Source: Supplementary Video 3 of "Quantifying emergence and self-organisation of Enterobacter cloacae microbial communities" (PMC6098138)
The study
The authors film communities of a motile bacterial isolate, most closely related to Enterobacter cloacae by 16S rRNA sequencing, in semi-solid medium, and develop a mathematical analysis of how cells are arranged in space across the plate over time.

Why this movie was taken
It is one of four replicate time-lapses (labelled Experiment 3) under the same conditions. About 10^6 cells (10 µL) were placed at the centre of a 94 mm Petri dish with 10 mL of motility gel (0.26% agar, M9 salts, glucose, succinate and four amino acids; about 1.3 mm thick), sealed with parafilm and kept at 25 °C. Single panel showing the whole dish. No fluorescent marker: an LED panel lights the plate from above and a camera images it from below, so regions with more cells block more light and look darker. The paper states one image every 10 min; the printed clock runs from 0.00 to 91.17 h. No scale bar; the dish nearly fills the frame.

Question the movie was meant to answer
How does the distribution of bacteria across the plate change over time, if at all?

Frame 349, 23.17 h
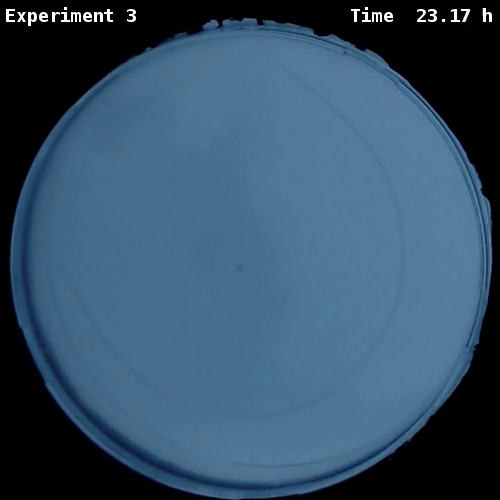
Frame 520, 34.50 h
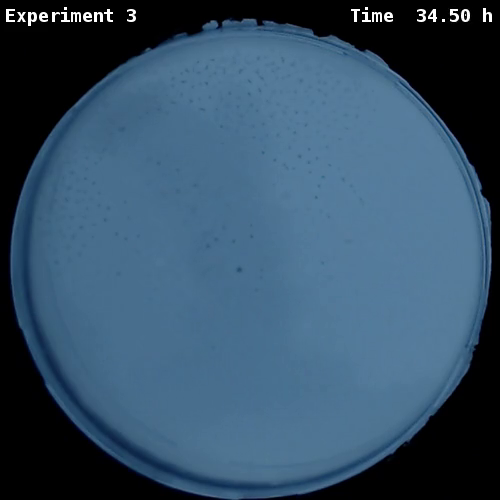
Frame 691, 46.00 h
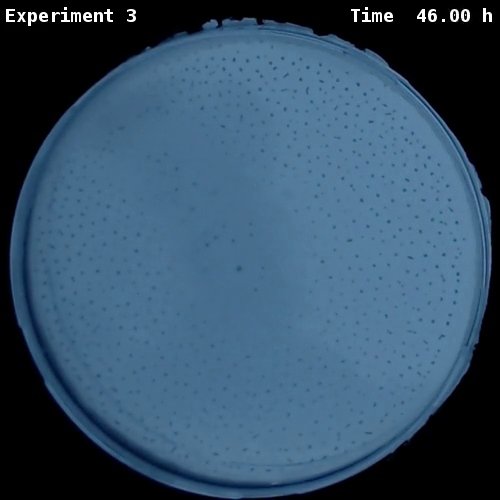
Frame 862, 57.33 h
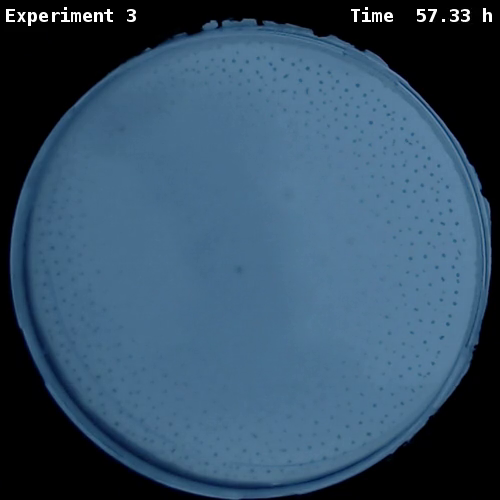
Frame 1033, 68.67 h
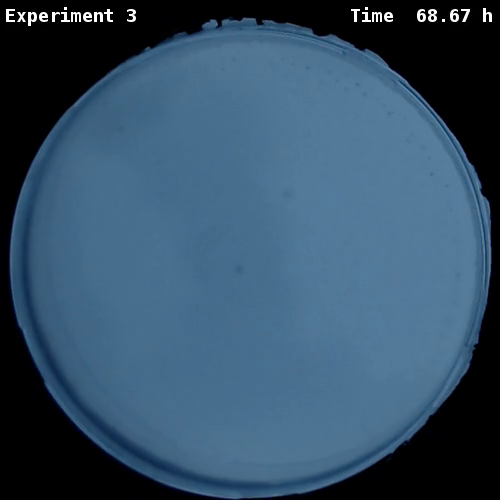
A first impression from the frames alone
Aggregate lifetime is set by position, not by aggregate age. Seen: spots appear first flanking the second population and last at the far wall, yet they vanish from the centre outward, with the early-clustering sector among the last to clear. Aggregates in that sector therefore persist far longer than late-formed ones elsewhere. Inference: dissolution is not an internal timer started at aggregate formation. An external field, such as exhaustion of substrate or oxygen, or the aggregate's initial mass, more likely sets it. Formation and dissolution thus seem to have different controls, which a single density-and-attractant rule may not give.

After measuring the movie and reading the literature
Bacterial clumps dissolve by place, not age
On four plates, clumps of swimming bacteria dissolved in an outward order that depended on where they sat rather than on when they formed, about 32 to 35 hours after the first wave of cells crossed each place, but the earliest-forming area was not among the last to clear, as had been claimed.

After a band of swimming cells crosses the plate, the bacteria left behind gather into several hundred dark clumps, which later dissolve. The first reader proposed that position, not age, sets a clump's lifetime, and that the earliest-forming sector is among the last to clear.

The second claim fails in all four plates: the earliest-forming area almost never overlaps the last to clear (0.00-0.01). In Experiment 3 one early sector, at the upper right, looks late, but its clumps are about twice as dark and stay visible longer; the other early sectors clear first in the outer ring.

The first claim largely holds. In Experiment 3, formation time says almost nothing about fixed-threshold loss (rho 0.01), while distance from the inoculum says much (0.75). A synthetic movie with fixed-life clumps gave 0.91-0.97 with the same tracker. The half-peak value, 0.45, is not zero, since both events run broadly outward.

I then mapped when the band crossed each place. Among clumps crossed together but born over four hours apart, the later-born outlasts the earlier in only 0.15 to 0.52 of pairs. Among clumps born together but crossed over three hours apart, the later-crossed outlasts the other in 0.80 to 0.99 of pairs, by 4.5 to 8.6 hours. The mean delay from band to half-loss is 32-35 hours in all four. Experiment 4 forms clumps about six hours sooner than the others, yet they reach half-loss only 1.1-2.5 hours sooner.

Several results go against the band as the cause. In Experiment 1, band time adds nothing once radius, wall, birth and darkness are held, and formation time keeps some effect; the band keeps its share in the other three. Including merged clumps weakens the link, and the delay grows somewhat towards later-crossed places. Darker clumps outlast their neighbours a little. Position over age is therefore firm; band over plain geometry is about even.

A slow change in the medium, such as running out of a substrate, of attractant production or of oxygen, would explain this. None was measured or altered, so the mechanism is inference.

The source paper says only that aggregates disintegrate. Its Fig. 1a shows a cleared centre and surviving edge at 50 hours without comment; its other figures and supplement treat formation or theory. The nearest paper, PMC8759663, reports dissolution after 36 hours and models it through falling attractant, without a map of its order in the passages read. Older E. coli pattern papers could not be checked. Outward loss behind a feeding front is unsurprising; its separation from formation time is what I did not find in print.

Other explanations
1) Fixed lifetime after birth. For: area half-rise and half-fall correlate at 0.74-0.91 with life SD only 2.1-2.6 h; Experiment 1 keeps a birth partial of 0.33. Against: synthetic control, matched pairs in 4 of 4 plates, no consistent local birth effect (half-peak -0.12, -0.18, -0.18, 0.17). Main cause: about 5%.
2) Peak mass. For: darker spots outlast neighbours in 4 of 4 plates (local half-peak rho 0.31-0.40); partials 0.38, 0.36, 0.12, 0.09, and 0.38-0.51 with merged spots. Against: position alone gives R2 0.83-0.91 for half-peak loss, and peak adds 0.01 or less. A second-order factor; main cause about 10%.
3) Plain geometry (radius, wall, thicker edge gel). For: Experiment 1; the last spots hug the wall; radius R2 is 0.73 against 0.82 for band in main. Against: radius and wall partials are near zero in Experiments 2, 3 and 4 (-0.10 to 0.14). About 35% against the band reading.
4) Threshold or fog. Explains much of the apparent persistence at the upper right, not the outward order, which survives half-peak scaling. About 5% for the order.

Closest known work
PMC8759663 (opened, keyword passages), the nearest: same organism; aggregates peak at 22.5 h and 'begin to dissolve' after 36 h; its model dissolves aggregate cores when attractant falls below a motility threshold; it discusses a possible molecular clock and oxygen gradients. Same: aggregates form, then dissolve. Left as new: loss mapped by position, birth compared with loss spot by spot, and loss linked to band passage.
PMC6448878 (opened, keyword passages): Enterobacter bands at 2-5 mm/h, likened to Adler's glucose or oxygen bands; nothing on aggregate loss found.
PMC6098138 (source, opened): see above.
PMC3789734 (not opened; abstract opening seen): simulated E. coli patterns from ambient and secreted attractant. The classic Budrene-Berg papers did not appear in my searches and were not checked.

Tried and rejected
Early sector last to clear: rejected in 4 of 4 plates. Fixed lifetime: rejected as main rule. Peak mass alone: rejected as main rule, kept as second-order. First area measure made life look nearly constant, since half-rise follows spot growth; repeated with 20% onset, the onset-fall correlation fell only to 0.54-0.86. In the first regression the band partials were 0.30-0.50 for fixed threshold and radius kept 0.63 in Experiment 2; fog gaps had corrupted the raw band map, so band time was refitted (residual SD about 0.3 h). Including merged tracks weakens every band correlation (e.g. 0.91 to 0.63 in Experiment 4). Across-plate prediction: band beats onset in 3 of 4 plates, but radius slightly beats band in 2.

